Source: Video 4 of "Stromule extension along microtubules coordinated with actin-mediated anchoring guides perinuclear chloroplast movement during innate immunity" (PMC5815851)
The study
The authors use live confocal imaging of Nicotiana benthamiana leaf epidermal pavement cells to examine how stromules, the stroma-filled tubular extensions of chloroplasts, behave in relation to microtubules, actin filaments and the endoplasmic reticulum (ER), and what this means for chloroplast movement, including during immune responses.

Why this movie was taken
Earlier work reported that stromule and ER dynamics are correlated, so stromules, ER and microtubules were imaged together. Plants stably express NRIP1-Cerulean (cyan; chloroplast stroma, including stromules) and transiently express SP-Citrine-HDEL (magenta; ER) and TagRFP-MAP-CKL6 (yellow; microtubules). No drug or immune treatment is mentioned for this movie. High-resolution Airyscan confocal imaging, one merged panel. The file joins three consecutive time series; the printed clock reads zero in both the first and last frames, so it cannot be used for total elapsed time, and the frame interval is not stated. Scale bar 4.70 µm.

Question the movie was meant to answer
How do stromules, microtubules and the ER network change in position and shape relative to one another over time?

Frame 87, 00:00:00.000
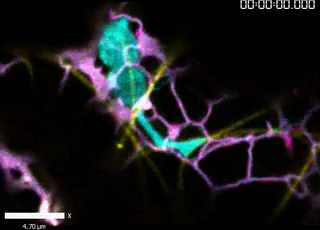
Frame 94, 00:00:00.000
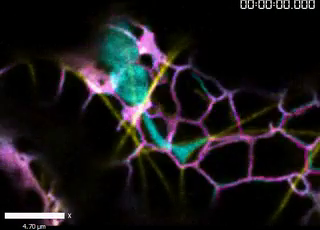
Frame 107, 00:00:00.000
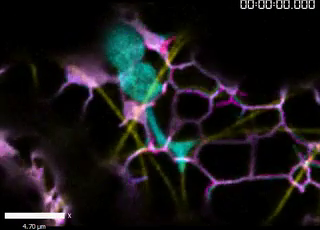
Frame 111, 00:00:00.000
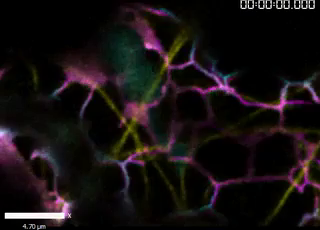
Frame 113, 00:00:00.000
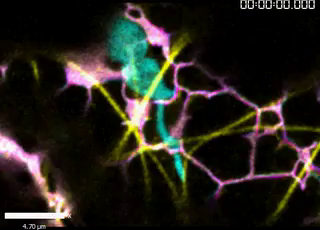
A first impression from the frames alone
Stroma and ER each recoil alone from the same contact site. Frames: around frames 76-81 the stroma snaps in by about 0.9 µm while the ER tubule hardly moves at first. Around frames 100-107 the ER tubule, drawn into a V, springs back about 1 µm while the stromal point stays out along the filament and creeps farther. Inference: both membranes were under tension and at least two separable links exist here, one holding stroma near the microtubule and one joining ER to stroma or to the same track. Release in both orders is hard to explain by simple ER towing.

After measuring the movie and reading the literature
Chloroplast arm and ER let go separately
In one leaf cell, a side point of a chloroplast extension snapped back from a microtubule leaving the neighbouring ER strand behind, and about two minutes later the ER strand slipped off the regrown point while that point stayed out; each order was clearly seen only once or twice.

The deciding test for two separate links, cutting one membrane or timing its recoil, cannot be run on this movie, and a check added now went against part of that reading.

A stromule's side point sits on a microtubule with an ER tubule just beyond it. In one cell, on one microtubule, the stroma let go before the ER 2 times and the ER before the stroma 1 time.

In the main stroma-first event (frames 75-77) the stromal edge snaps in 0.96 µm within one image, about 8 s; the result holds at five thresholds and is the only step of its size in frames 47-109. The ER moves 0.32 µm at once and 0.56 µm by frame 81, so it lags rather than stays still. However, it was already nearly straight before the snap (bow 0.04-0.12 µm). It had little to recoil from, so its lag is not evidence that the ER has its own hold.

The stroma regrows, and from frame 83 to 104 both move outward at 0.014 µm/s (r = 0.98), the ER about 0.36 µm ahead. The ER is drawn into a V bowed by over 1 µm. At frame 104 one arm already crosses the stroma; by 107 the ER has sprung back 1.0 µm. The stroma does not clearly retreat. Whether it creeps on in frames 104-109 is unsure once drift and threshold are considered; clear extension is visible only across the splice. ER jumps above 0.3 µm are also ordinary here, 12 of 112 control steps.

What is seen is release in both orders. What is inferred is that the stroma has its own hold and the ER is a loose sling that it stretches and that can slip off. That makes simple towing by the ER unlikely in the one ER-first event. It does not need two adhesive links. Actin was not labelled and depth is unknown. In the one other movie tested with ER (Video 3), one weak stroma-first case stands against one case where both relax together.

The source paper shows the ER-first event in Fig 2C and calls the ER remodelling independent of stromule extension. The snap precedes its first panel. PMC10726010 already describes stromule retraction when ER contact breaks and suggests independent cytoskeletal holds. What remains new is small: a measured stroma-first release, paired with the published ER-first one.

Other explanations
1. Two separable adhesive links (the reader's). The deciding test, cutting either membrane or fast recoil curves, cannot be run on this movie. For: stroma-first 2 times and ER-first 1 time on one microtubule. Against: the ER was nearly straight before event 1, so its lag does not show an ER hold; event 2 looks like slipping. About 12%.

2. ER tows the stroma. For: the ER leads by about 0.36 µm in frames 83-104; PMC10726010 reports stromule retraction when an ER contact breaks. Against: the stroma does not clearly retreat after the ER leaves (1 of 1 event). As the sole cause, about 6%.

3. Actin-myosin moves both. Not labelled, so untested; it may be the identity of the stromal hold. About 10%.

4. Ordinary ER remodelling coinciding by chance in event 2. For: 12 of 112 control ER steps exceed 0.3 µm. Against: V apex exactly at the stromal tip and r = 0.98 beforehand. A new ER bridge followed by loss of the V is a variant that one image (frame 104) cannot rule out.

5. Different depths. After event 2 the ER does lie across the stroma; plane or projection is not stated in the text I found. Lockstep motion argues against pure overlap. Under 5%.

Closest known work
Nearest opened: PMC10726010, Arabidopsis. Stromules retract quickly when a BnCLIP1-marked link to the ER breaks, while another portion can stay extended, 'perhaps due to independent interactions with cytoskeletal elements'. Same: transient plastid-ER coupling plus independent cytoskeletal holds. Differs: no microtubule label; I found no case of ER springing back while stroma stays.
PMC5815851 (opened): same movie; already reports ER remodelling independent of the stromule (event 2).
Left as new: the stroma-first release with the ER left behind (2 events, one cell), and its pairing with event 2 on one microtubule, with distances.
Schattat et al. 2011 and Andersson et al. 2007: known only as cited in those papers, not opened. PMC8355327 (ER tubule dynamics, animal cells): abstract only, not opened.

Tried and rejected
Doubled frames and splices: present, but both main events lie between distinct images inside series 2. Drift: negligible for event 1; for event 2 it is small against the ER recoil but large enough, with threshold choice, to make the stromal creep in frames 104-109 uncertain, so I withdraw that as a firm point. Edge threshold: event 1 is unchanged at five thresholds. Hidden stromal strand: none resolved. ER lag as proof of an ER hold: dropped, because the ER was nearly straight before event 1. Rarity of the ER jump: not unusual (12 of 112 control steps), whereas the stromal snap is the only step of its size in frames 47-109. The frame 113 edge in a check is cut off by the search range; a check was used. Automatic tip tracking in Video 1 failed and was discarded. Video 7 has no ER label.

